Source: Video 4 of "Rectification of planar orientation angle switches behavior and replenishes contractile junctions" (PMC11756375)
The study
The authors film the epithelium of living early Drosophila embryos during germband extension, when the tissue lengthens along the head-to-tail (anterior-posterior) axis as neighbouring cells exchange places. They segment and track the cell-cell interfaces and measure their length and orientation. They call interfaces aligned with the dorsal-ventral axis vertical, those aligned with the anterior-posterior axis horizontal, and those in between transverse.

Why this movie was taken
It gives a tissue-level view of which interfaces shrink away completely, and when. It is a single panel. Grey shows cell outlines from a fluorescent marker; which marker was used here is not stated. No drug or mutation is mentioned. Drawn lines mark interfaces that will fully contract, coloured by the time until they do: blue, within 5 min; green, 10; yellow, 15; orange, 20; red, 25. Spinning disk confocal, 63x objective, 25°C. The movie begins around the onset of germband extension. Playback is 7.5 frames per second; the frame interval and scale are not given, and no clock or scale bar is visible.

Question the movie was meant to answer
How do the length and orientation of the marked interfaces change over time, and is an interface's orientation at the start related to when it contracts?

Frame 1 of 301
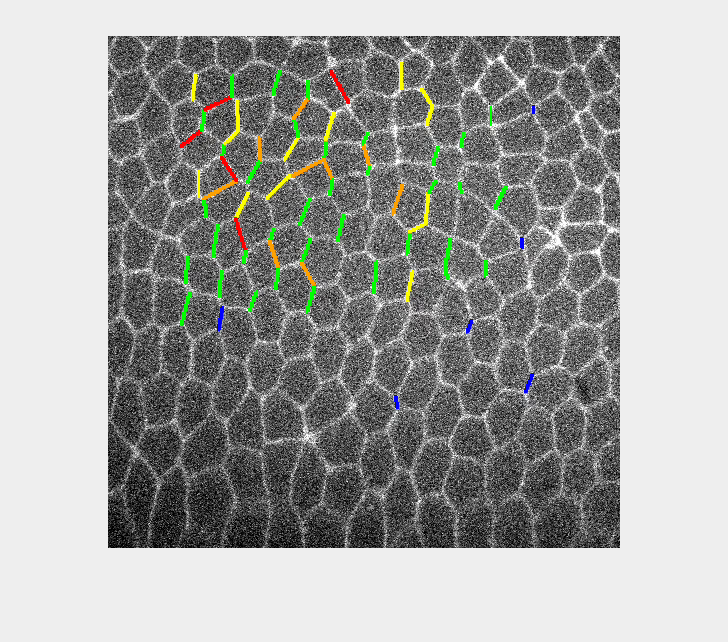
The germband is a single-layered epithelium whose cells are joined by adherens junctions and pulled on by cortical actomyosin. In other work, pair-rule patterning and Toll-family receptors enrich myosin II at vertical interfaces. These shrink until their ends meet in a four-way vertex or multicellular rosette, and a new horizontal interface then grows, so cells intercalate and the tissue lengthens from head to tail. Here the outline marker reports only cell shape, not myosin or tension. The overlay is retrospective: each marked interface is already known to disappear, so the test is whether its starting orientation predicts when.

At this onset the epithelium is a closely packed sheet of mostly polygonal cells, and the marked interfaces are still intact. Those due to vanish within 5 or 10 minutes lie almost all close to the dorsal-ventral axis; some are already short, others still span much of a cell side. Those due at 15 minutes are mixed, and many of those due at 20–25 minutes are oblique, joining steeper, earlier-fated neighbours into zigzag chains. Late interfaces therefore probably have to rotate toward vertical before they can contract, though one frame cannot show this. Cells toward one edge are stretched dorsoventrally, perhaps by pulling from mesoderm invagination.

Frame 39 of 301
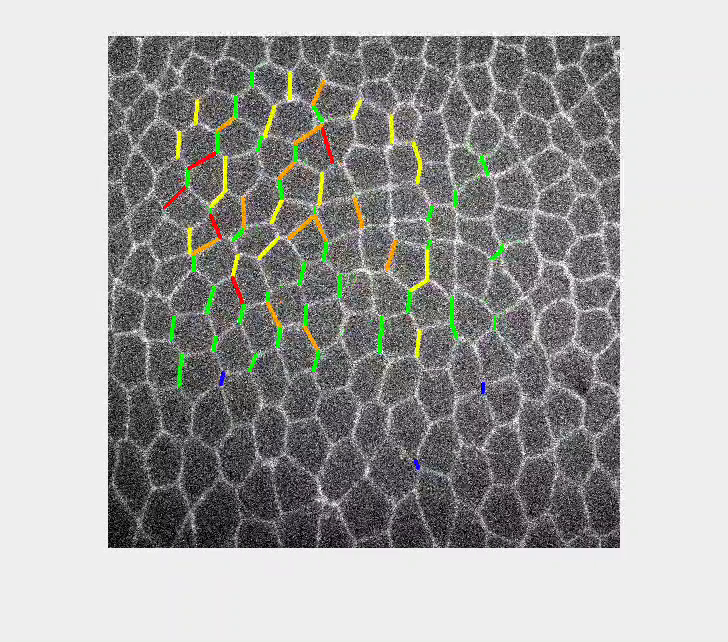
The first interfaces have now been consumed, and they are the steep, short ones. Three of the six in the 5-minute class are gone and the rest are short, while in the 10-minute class several have shrunk sharply or vanished, including two flanking an oblique 20-minute interface. That interface survives as its steep neighbours disappear, so loss is local rather than a uniform shortening of the sheet. Polarised junctional myosin would explain this, but is not seen here.

Most 20–25-minute interfaces stay long. Several have tilted modestly toward vertical, especially in the zigzag chains, but others have not turned or have become slightly more oblique. Reorientation before contraction is thus supported only in part. Shrinking neighbours could be dragging the shared vertices.

The whole sheet also moves toward the edge of dorsoventrally stretched cells, carrying many out of view and bringing newly tracked interfaces in behind. This fits ventral pulling by the mesoderm, though embryo drift could contribute.

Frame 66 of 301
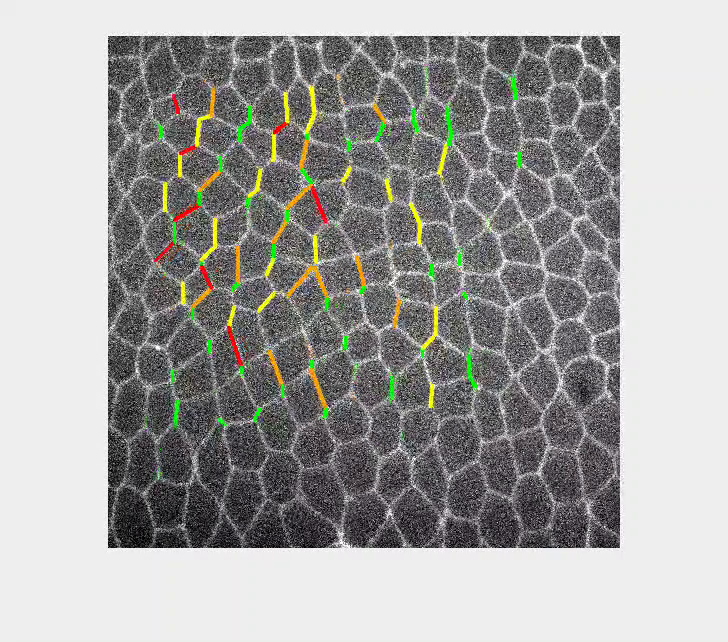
The germband is now consuming its second wave of steep interfaces. The last 5-minute interfaces have gone, and about four in ten of the 10-minute interfaces marked at onset are reduced to stubs or lost, while most 15-minute interfaces still span much of a cell side.

In several zigzag chains, the late interfaces lengthen and turn toward vertical as their steep neighbours shrink. Two ventral 20-minute interfaces have grown by roughly a third, a nearby 25-minute one by little more than a tenth, and several shallower 20-minute interfaces have steepened by 10° or more. Vertices shared with a contracting neighbour are probably being pulled, stretching and rotating the next interface. Turning could in turn let it recruit more myosin, but this is unseen. Reorientation before contraction is therefore better supported than before, though not universal: two oblique 25-minute interfaces at one flank barely turn.

The sheet keeps moving ventrally, and it is already converging and extending: the marked region spreads about 5% head to tail and narrows 3–6% dorsoventrally.

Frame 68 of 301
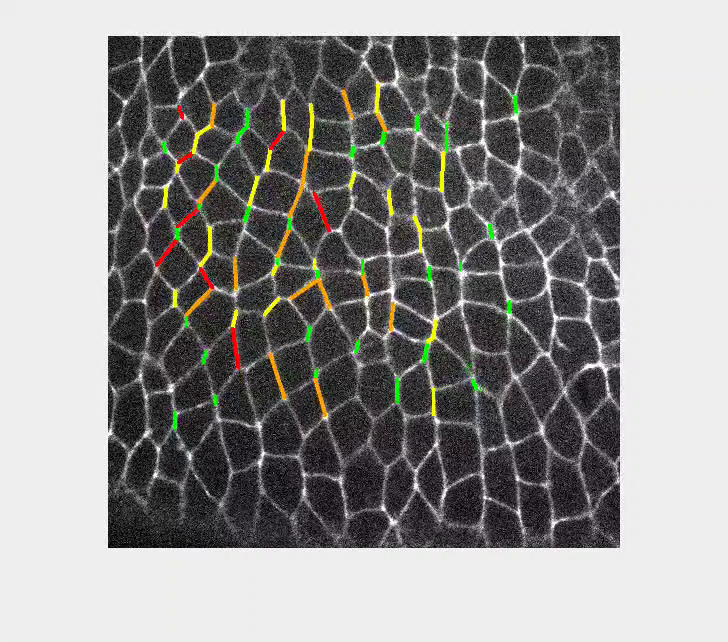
The germband has had almost no time to rearrange: only two frames, some 10 s, separate this view from the last. Yet within that step the outlines sharpen abruptly, and late interfaces change length by about 16% and angle by about 5°, roughly double the usual variation between frames. A jump that fast across the whole sheet is most likely a shift to another depth in these tall cells, where contacts need not be arranged identically, rather than a burst of contraction.

At this depth the central zigzag looks further advanced. The oblique 10-minute interface that separated two 20-minute interfaces is absent, so these meet end to end in a steep, nearly continuous line, and the 25-minute interface that met them sits slightly apart. A neighbour exchange has probably happened or is nearly complete here, but its timing, and any pulling of the 20-minute vertices into line, cannot be read from this step. Such alignment would suit a supracellular actomyosin cable, but myosin is not shown.

For the same reason, the steeper oblique 25-minute interfaces at the flank and the shorter 15-minute interfaces should not be counted as rotation or contraction, nor the 10-minute marks that vanish or reappear as real events. The ventral drift of the sheet continues almost smoothly, so no long gap in time is likely.

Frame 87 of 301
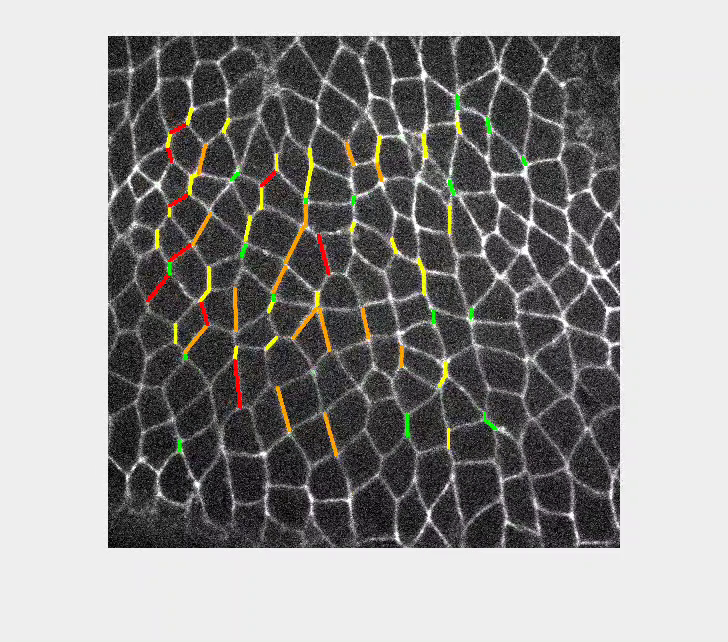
The germband is now clearing many of its remaining 10-minute interfaces, and contraction is passing to the 15-minute class. Roughly half of the 10-minute interfaces are lost and many others are stubs, while several steep 15-minute interfaces shorten by a quarter to nearly a half.

Their later neighbours inherit the length. A central 20-minute interface grows by about a third as the 10-minute interface above it collapses; toward the flank, another lengthens by a third and steepens by about 8° once its neighbours at both ends are gone. Shared vertices are probably pulled by the contracting side, although tissue stretch could contribute.

In the central zigzag, another 10-minute link vanishes, leaving three 20-minute interfaces nearly end to end. One oblique 10-minute interface persists and tilts away from vertical, so starting orientation predicts timing imperfectly. The tracked region spreads 4–5% head to tail and narrows by about 5% dorsoventrally, so convergence and extension proceed together.

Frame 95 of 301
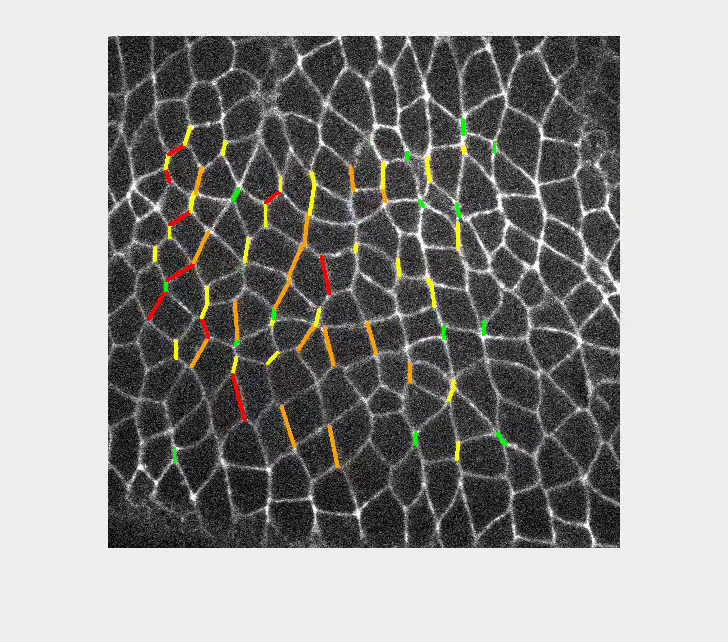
The germband keeps narrowing as it lengthens, which is convergent extension, and does so faster than before. Landmarks on the marked cells draw together by about 3% along the dorsal-ventral axis and spread by a similar amount head to tail within eight frames.

Several 10-minute stubs are consumed. In the central zigzag, the last link above the 20-minute interfaces disappears, so a steep 15-minute interface meets the uppermost one directly; that 20-minute interface lengthens by about a fifth. Just below, two 20-minute interfaces that shared a vertex separate slightly, possibly the start of a new horizontal contact.

Rotation is local and mixed. At the flank, an oblique 20-minute and an oblique 25-minute interface steepen by roughly 6–8° without elongating, probably because shared vertices shift, while two very oblique 25-minute interfaces nearby tilt away from vertical by about as much.

Some 15-minute interfaces shorten by about 10–20%, but most hold their length. Flickering 10-minute marks probably reflect near-point contacts at the limit of segmentation.

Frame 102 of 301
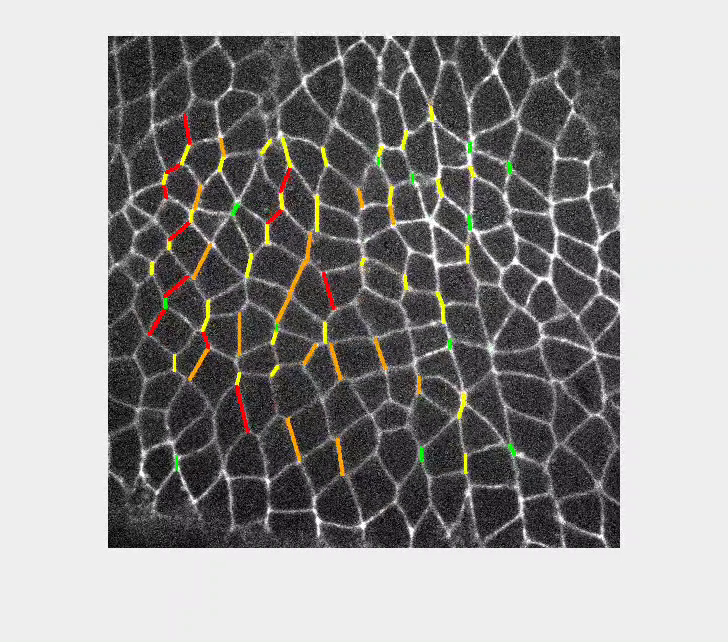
Contraction now runs through the 15-minute class, most strongly among the more dorsal cells. Several of their steep interfaces lose roughly a quarter to a third of their length, while others nearby and more ventrally hold theirs, so shortening stays local. The 20-minute interface in line beneath one shrinking 15-minute interface does not clearly lengthen, so a contracting side does not always stretch its neighbour.

Two 10-minute interfaces collapse, leaving bright junction points where several cells probably meet. No new horizontal contact is clear at either.

At the flank, three oblique 25-minute interfaces steepen by about 5–8°; one lengthens by about a sixth, another by a tenth, and the third hardly changes, so rotation need not require stretching. Other late interfaces turn little.

The tissue extends 3–4% head to tail and narrows by about 3%. Its drift, until now almost purely ventral, gains a growing component along the head-to-tail axis; in other work, germband cells first move ventrally and then begin to move posteriorly [PMC11081494]. Marks newly appearing dorsally show tracking of incoming cells, not new contractions.

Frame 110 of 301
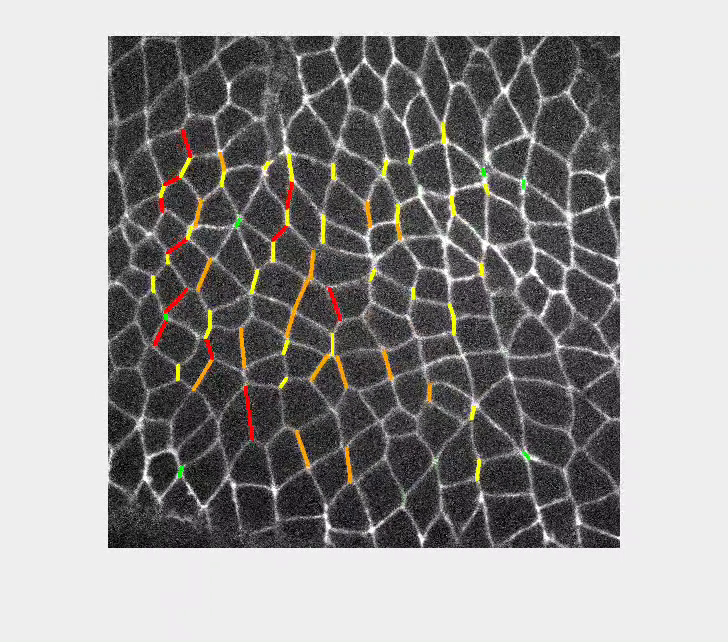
The germband now resolves one exchange while finishing others. Where the uppermost central 20-minute interface met a 15-minute one end to end, their tips move apart across a short oblique contact, probably the new interface that separates the old neighbours. The 15-minute side still loses about a quarter of its length, so a chain can break while its members contract. By contrast, the contact I suspected between two 20-minute interfaces lower down pauses: their upper ends draw slightly closer again.

Ventral to this, a 15-minute link shrinks to a stub, and the 25-minute interface attached to it lengthens by about a tenth and turns roughly 6° toward vertical, consistent with pulling on their shared vertex. Several other 25-minute interfaces steepen by about 7–8°, but some do not turn, so late interfaces still do not all reorient.

About half the 10-minute stubs disappear, though flickering detection makes their exact endpoints uncertain. Marked cells spread about 4% head to tail and narrow about 3%.

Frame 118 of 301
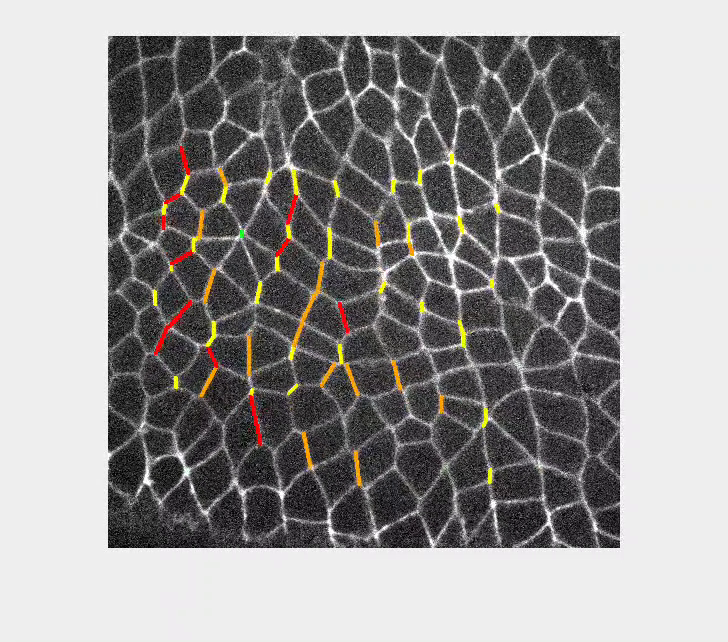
The germband narrows faster than before, while contraction deepens within the 15-minute class. Marked cells draw together by about 4–5% along the dorsal-ventral axis and spread about 3% head to tail. The most dorsal 15-minute interface loses more than half its length, and others dorsally, centrally and in one ventral cell row lose roughly a fifth to a third. Many hold steady, and a few even lengthen, so shortening remains junction by junction.

Nearly all 10-minute stubs are now undetected. At the flank, one such stub flickers out, leaving two oblique 25-minute interfaces end to end, but neither stretches and they steepen by at most 4°. Elsewhere, a few 20- and 25-minute interfaces turn 5–11° toward vertical without elongating, while about as many tilt away, so vertex rearrangement probably turns them unevenly.

In the central chain, the short contact that had just opened above the uppermost 20-minute interface closes up by about half, so the resolution of an exchange can stall or partly reverse before the new contact grows.

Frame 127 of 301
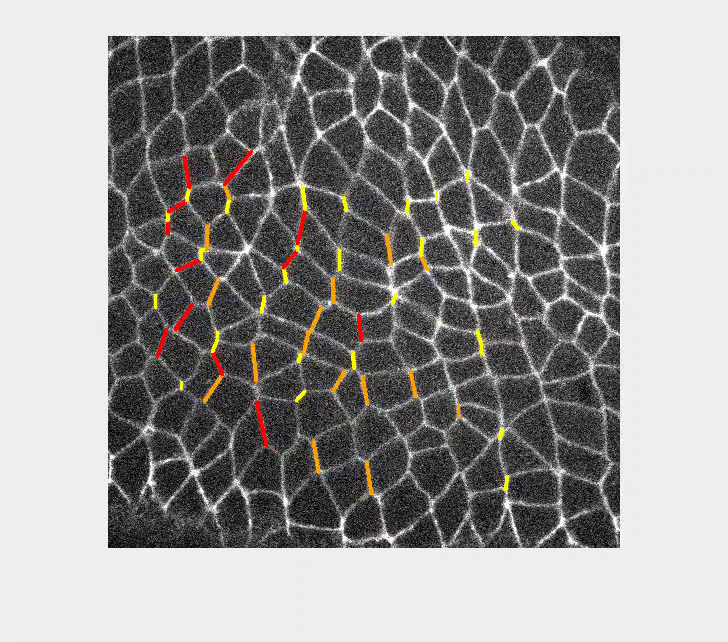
The germband passes from collapsing junctions to separating the cells they joined. At the flank, where a 10-minute stub left two oblique 25-minute interfaces end to end, their meeting point splits progressively, probably as a new horizontal contact grows. Both steepen by about 4–7°, so resolving an exchange, as well as contraction, may help rotate late interfaces. In the central chain, the uppermost 20-minute interface likewise parts from the two below, turns nearly vertical and shortens by about a fifth. Lower down, the two 20-minute interfaces whose separation had paused move apart again, widening the contact between their upper ends by about half. Former neighbours are thus being inserted between one another.

The last 10-minute mark disappears, leaving a bright vertex where several outlines converge, like an unresolved rosette. Several 15-minute interfaces shorten by about a third, and one more than halves, but others hold their length. A dorsal 20-minute interface lengthens.

Marked cells spread 4–5% head to tail and narrow about 4% dorsoventrally, consistent with exchanges now producing extension. The sheet now drifts as fast along the head-to-tail axis as it does ventrally. The long oblique 25-minute interface appearing dorsally is newly tracked, not newly formed.

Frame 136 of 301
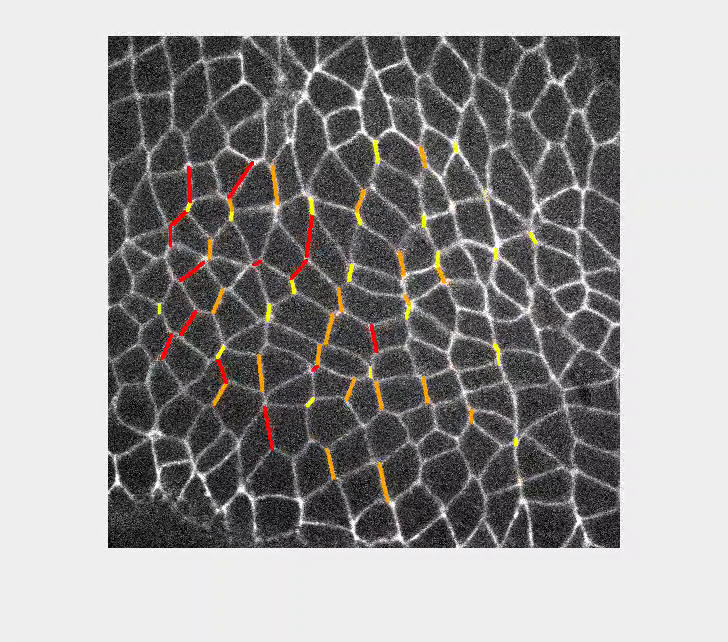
The germband hands contraction on along its chains as 15-minute links collapse. Near the flank, the link between two 25-minute interfaces shrinks to a flickering point, bringing them nearly end to end; the upper one lengthens by about a tenth with little turning. The most oblique flank 25-minute interface lengthens by about a sixth and steepens by more than 10°. By contrast, an oblique central-ventral 20-minute interface beside a shrinking 15-minute one keeps its tilt of about 30° and its length. If shared vertices are being pulled, cell geometry probably decides whether the late interface stretches, rotates or does neither. Several other 15-minute interfaces lose a quarter to 40%, but some hold their length.

Compact vertices are also opening. One bright central vertex yields a short, steep 20-minute contact, while another near the flank yields a tiny, strongly tilted 25-minute contact. Because both are marked for later loss, some new contacts may be transient, though segmentation is uncertain at this size.

Marked cells spread 4–5% head to tail and narrow 3–4%. Longer late interfaces first marked dorsally are newly tracked.

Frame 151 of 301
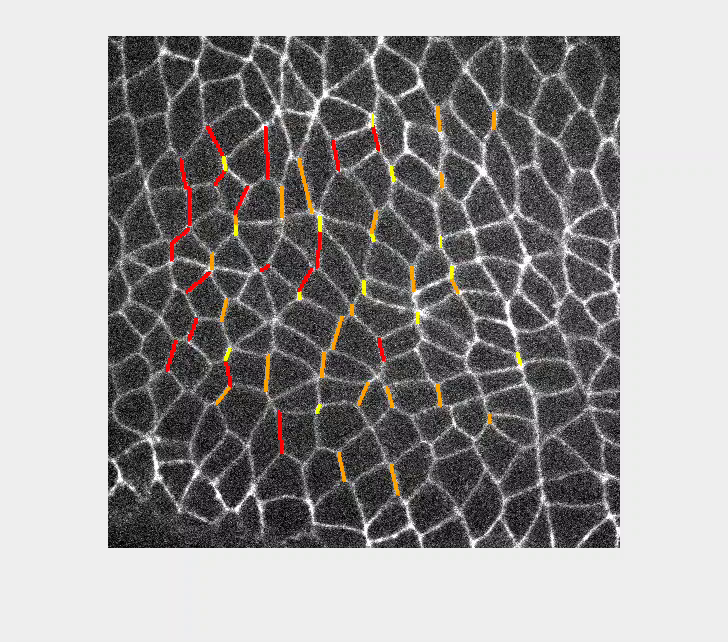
The germband has cleared much of its 15-minute class and now begins contracting the 20-minute interfaces. About half of the 15-minute interfaces are lost, including several among the brightly outlined dorsal cells. One collapses into a vertex where many outlines converge, probably a rosette. In the central chain, the uppermost 20-minute interface shrinks steadily by more than half while the one below lengthens by about a tenth, so chain members contract in turn. A dorsal 20-minute interface loses about a third.

At the flank, the two 25-minute interfaces that parted earlier sit further apart, steepening by 7–11°; the upper shortens, the lower lengthens. The horizontal contact between them therefore probably keeps growing. Another oblique 25-minute interface steepens by about 10° while shortening, whereas two oblique ones hardly turn.

Marked cells spread 4–5% head to tail and narrow by roughly 6–11%. The short 20-minute contact at the bright vertex is no longer detected, so it was transient or a segmentation error.

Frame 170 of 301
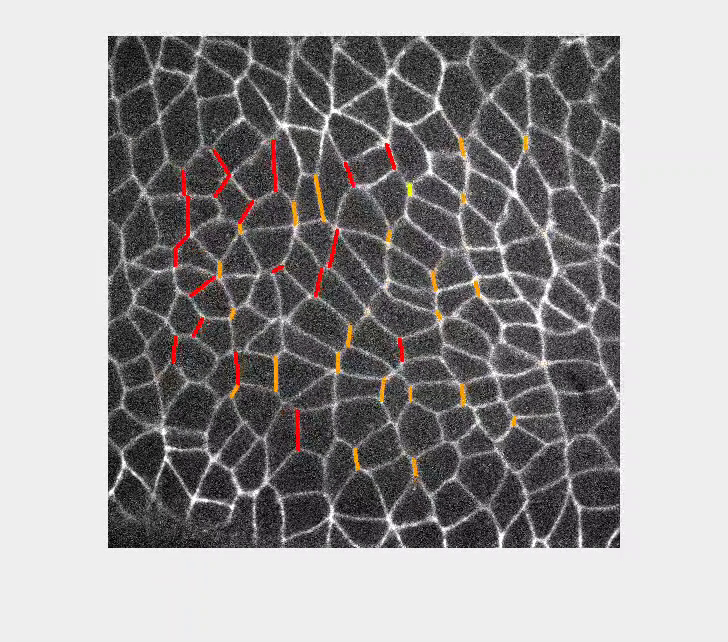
The germband has nearly exhausted its 15-minute class, and the 20-minute interfaces now carry the contraction. Only one of about fourteen 15-minute marks remains. Many 20-minute interfaces lose a fifth to a half of their length, though some hold theirs. In the central chain the uppermost member shrinks to a flickering point. The next one, which had been lengthening, now loses about 40% and steepens by roughly 10°, so contraction passes down the chain.

The 25-minute interfaces respond differently to lost neighbours. One lengthens by over a quarter and becomes nearly vertical after the stub at its end vanishes. Another steepens by about 20°, while the one joined above it tilts away. A third, oblique one grows by over half without turning. Pulled vertices probably stretch or rotate the next interface according to local geometry.

Marked cells spread 6–7% head to tail and narrow 6–8%, drawing together from both sides. The ventral drift of the sheet has almost stopped, but its drift along the head-to-tail axis continues, so the motion is now mainly that of axis extension. The vertex I called a probable rosette opens and looks less compact, consistent with resolution.

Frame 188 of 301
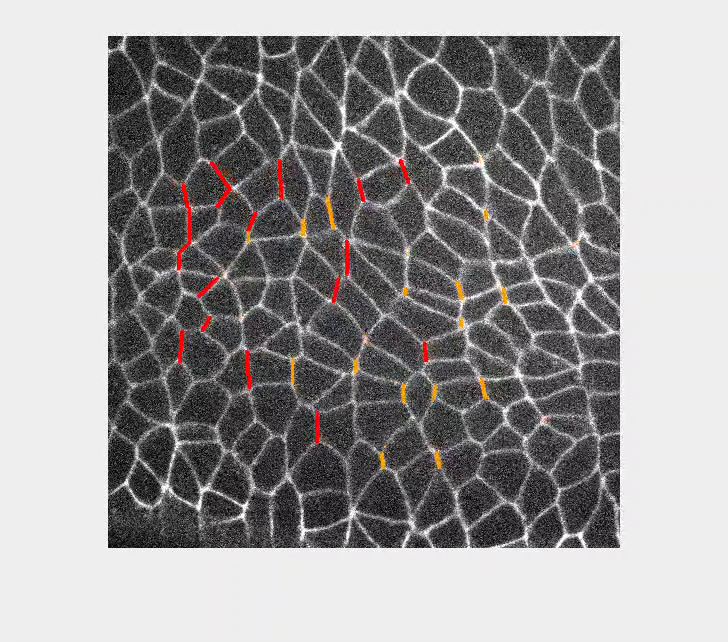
The germband works through its 20-minute class while contraction spreads into the 25-minute interfaces. The last 15-minute stub flickers out, and roughly a third of the 20-minute marks are lost. In the central chain, the second member shrinks to a near-point and the third loses over a third of its length, so contraction still passes down the line. Two long 20-minute interfaces shorten by nearly a third, though others hold.

Several already vertical 25-minute interfaces now lose about a fifth. A tilted central one swings about 12° to vertical while shortening by a fifth, and a flank one lengthens by about a fifth. The most oblique one, still some 45° from vertical, turns only slightly after the 20-minute stub at its end collapses into a multicellular vertex. Reorientation thus often precedes or accompanies late contraction, but unevenly.

The tiny, strongly tilted 25-minute contact disappears, probably a transient contact or a segmentation error. Marked cells spread 5–7% head to tail and narrow 5–7%, so convergent extension continues, but at about two-thirds of its peak rate in the preceding minutes.

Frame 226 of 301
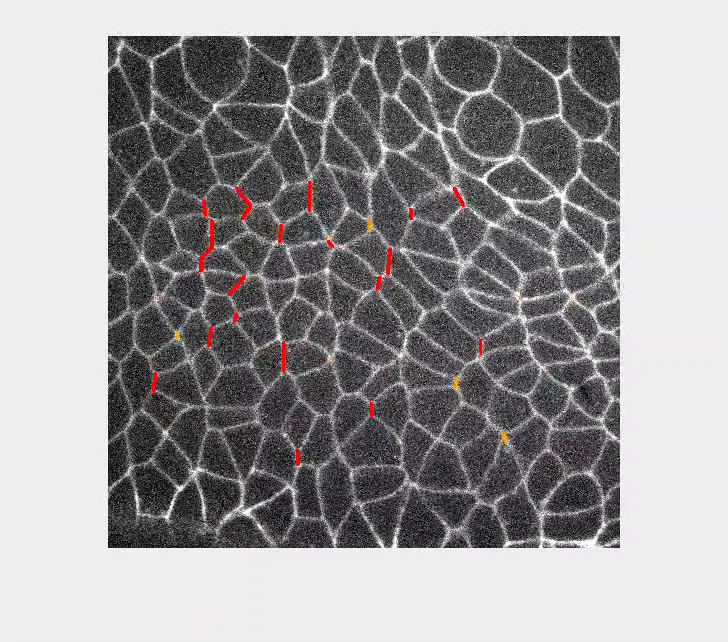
The germband is finishing its 20-minute class, and contraction now dominates the 25-minute interfaces. Only three of about sixteen 20-minute marks persist clearly; the longest has shrunk by roughly two-thirds. Several steep 25-minute interfaces lose about half their length, and others 15–40%.

Orientation matters, but not strictly. One late interface turns about 13° to nearly vertical, and the most oblique one turns about 7° while barely shortening. Yet another, still nearly 40° from vertical, shortens by about a third, and two tilt away by about 7°, so contraction does not always wait for alignment.

Two 25-minute interfaces near the flank part at their shared end, probably as a new horizontal contact begins. Marked cells spread about 10–15% head to tail and narrow 14–17%, so convergent extension continues.

Outside the tracked region, some cells are large and rounded, with narrow cells squeezed beside them. They may be entering mitosis, but no chromosomes or divisions are visible.

